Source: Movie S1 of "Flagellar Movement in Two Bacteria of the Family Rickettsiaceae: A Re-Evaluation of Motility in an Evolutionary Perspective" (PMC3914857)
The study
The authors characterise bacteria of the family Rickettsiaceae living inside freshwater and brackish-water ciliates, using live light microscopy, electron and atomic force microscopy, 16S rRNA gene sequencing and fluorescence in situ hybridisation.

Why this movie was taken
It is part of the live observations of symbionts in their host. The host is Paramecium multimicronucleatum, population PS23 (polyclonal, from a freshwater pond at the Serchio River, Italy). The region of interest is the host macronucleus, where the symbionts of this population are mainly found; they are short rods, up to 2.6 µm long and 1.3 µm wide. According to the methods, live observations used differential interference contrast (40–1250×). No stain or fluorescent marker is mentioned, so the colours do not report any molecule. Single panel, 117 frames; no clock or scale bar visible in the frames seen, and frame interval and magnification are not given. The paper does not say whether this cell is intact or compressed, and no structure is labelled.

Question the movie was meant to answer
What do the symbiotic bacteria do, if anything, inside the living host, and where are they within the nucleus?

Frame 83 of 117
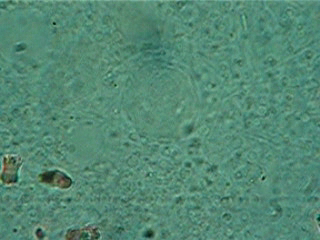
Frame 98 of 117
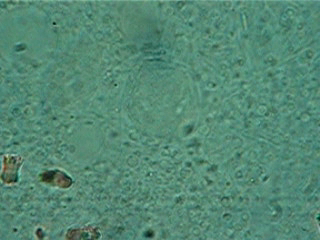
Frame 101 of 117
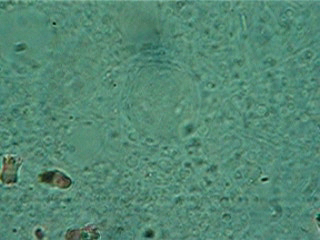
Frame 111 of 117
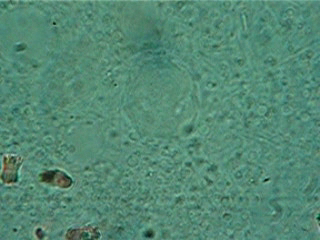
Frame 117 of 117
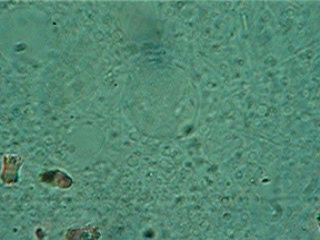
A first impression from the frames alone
One rod appears to stop and reverse along its own path. Seen (from the tracking in the notes; not resolvable on the contact sheets alone): a dark rod moves against the majority, rests at about frames 106 and 107, then returns at full pace. Known: many flagellated bacteria reverse by switching motor rotation or by flicking after a stall. Inference: a motor that can switch, or a cell that turns after being blocked. It is the strongest single event against passive carriage.

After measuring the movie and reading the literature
A bacterium may turn back on its rim
On the edge of a Paramecium nucleus, where bacteria swim both ways around the rim, one dark rod seems to move one way, pause for about a frame and go back the way it came, but this happens once in one movie, and one rod sinking from view just as another surfaces is not ruled out.

This is one event in one cell, and no test available here proves that it involves one rod. What is seen is a turn; that the same bacterium made it is likely but unproven; how it turned is untested.

Bacteria in this nucleus travel along its rim like traffic on a ring road. Unwrapped, the rim shows streaks running both ways at about 6 px per frame, more of them clockwise. On the upper arc, under the stacked bars, a dark rod steps counterclockwise between frames 105 and 106 (s=179 to 173), lies elongated at s=169-172 in frame 107, then runs clockwise to s=198 by frame 111. These moves far exceed the roughly 1 px of jitter.

The approach from frame 102 is weaker. Spots at s=194-198 in frames 101-103 and at s=187 in frame 104 could be the same rod, but a spot also sits at 187 in frame 103, and an automatic test finds no precursor for frame 105.

Against a single rod: 23 of 215 strong spots appear without a precursor, one of them at nearly this place in frame 116. Rods visibly cross elsewhere. General chance tests are not significant once the shared frames are left out (4 candidates against 1.9 or 2.8, P=0.135 and 0.345). A template shaped after this event is matched by chance in 11.5-14.5% of trials.

For it: contrast and radius hold steady through the turn, and neither leg clearly continues straight on. The strict template gives two hits against 0.12-0.16 expected (P=0.002-0.015), but it was built after seeing the event, and the other hit lies at a crossing. I put one-rod reversal at about 55% and exchange at about 30%.

The proposed causes, a switching motor or a turn after a block, cannot be tested: no flagella or blocking rod are resolved. Nor is this the strongest evidence against passive carriage. Two-way traffic on the same rim, and in a channel of Movie S2, is stronger. Four channels in S2 show no clear reversal; S3 has too few distinct frames.

The source paper reports circular swimming here and, in the passages read, no reversal in this species; it denies reversal in Gigarickettsia. Its figures show structure and location, not motion. Stop-and-back-up is well known in crowded E. coli. If real, this is an ordinary bacterial behaviour seen once in a new setting. A faster recording of the same rim would settle it.

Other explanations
(1) Exchange of two rods, one leaving focus near s=170 as another enters (about 30%). For: dense two-way traffic, visible crossings elsewhere, single-frame flashes including at nearly the same spot, weak possible continuation at s=159 in f109, elongated body at f107, chance of a look-alike 11.5-14.5%. Against: needs loss and appearance within about 3 px and a frame at matching contrast and radius, with mostly empty extensions.
(2) One clockwise rod that rose into focus at f105-107 and wobbled about a body length, with no true counterclockwise run (about 12%). For: no linked precursor by the automatic test. Against: the f105-106 step of 6 px equals a normal running step, and a spot at f104 (s=187) would extend the run.
(3) Drift, jolt or compression artefact (about 3%). Against: jolt about 1 px, moves about 6 px, frames distinct.
(4) Passive carriage by a flow that reversed (under 1%). Against: other rods kept moving clockwise in the same frames.

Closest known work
Nearest in behaviour: PMC7326100 (opened, passages): peritrichous E. coli in swarms jam, stop and back up, even without motor switching. Same: stop and return. Differs: organism, setting, flagella seen, hundreds of cells counted; reversal takes about 0.5 s, while our frame time is unknown.
Nearest in organism: PMC3914857 (opened, passages): this movie; circular swimming reported, no reversal statement for this species.
PMC7721670 (opened, passages): same symbiont, 'incessant motility' in the macronucleus, too fast for clear live pictures; no reversal in the passages read.
PMC7183750 (opened, passages): same symbiont, short moves through chromatin bodies; no reversal in the passages read.
PMC12205082 (opened, passages): P. putida in agar often leaves traps by reversing; polar flagella.
PMC3837311 (opened, passages): Lyticum, flagellated Rickettsiales symbionts of Paramecium that do not move.
Left as new: only a possible single reversal of this symbiont inside a living nucleus.

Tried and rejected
A first ring trace with a false kink near s=140 was replaced. A four-leg score put the event in the top 0.15% of sites, but chance pairing gave similar counts (3 against 1.8, P=0.27). A strict gap-free search missed the event. A fixed-speed score recovered 59 of 60 injected reversals and gave 5 candidates against 1.1 (P=0.003); this was rejected as an excess because shared apex frames and local clustering inflate it, and two of its five are visible crossings (f24 s59, f82 s61). The opposite kind, clockwise to counterclockwise, shows no excess. An event-shaped template gives 2 strict hits (P=0.002-0.015), 3 at middle thresholds (P=0.012-0.095) and 6 at loose ones (P=0.068-0.232); it is post hoc and one strict hit lies at a crossing. A second V-like trace near s=150, f57-62, was not accepted because it has a gap at f59-60.

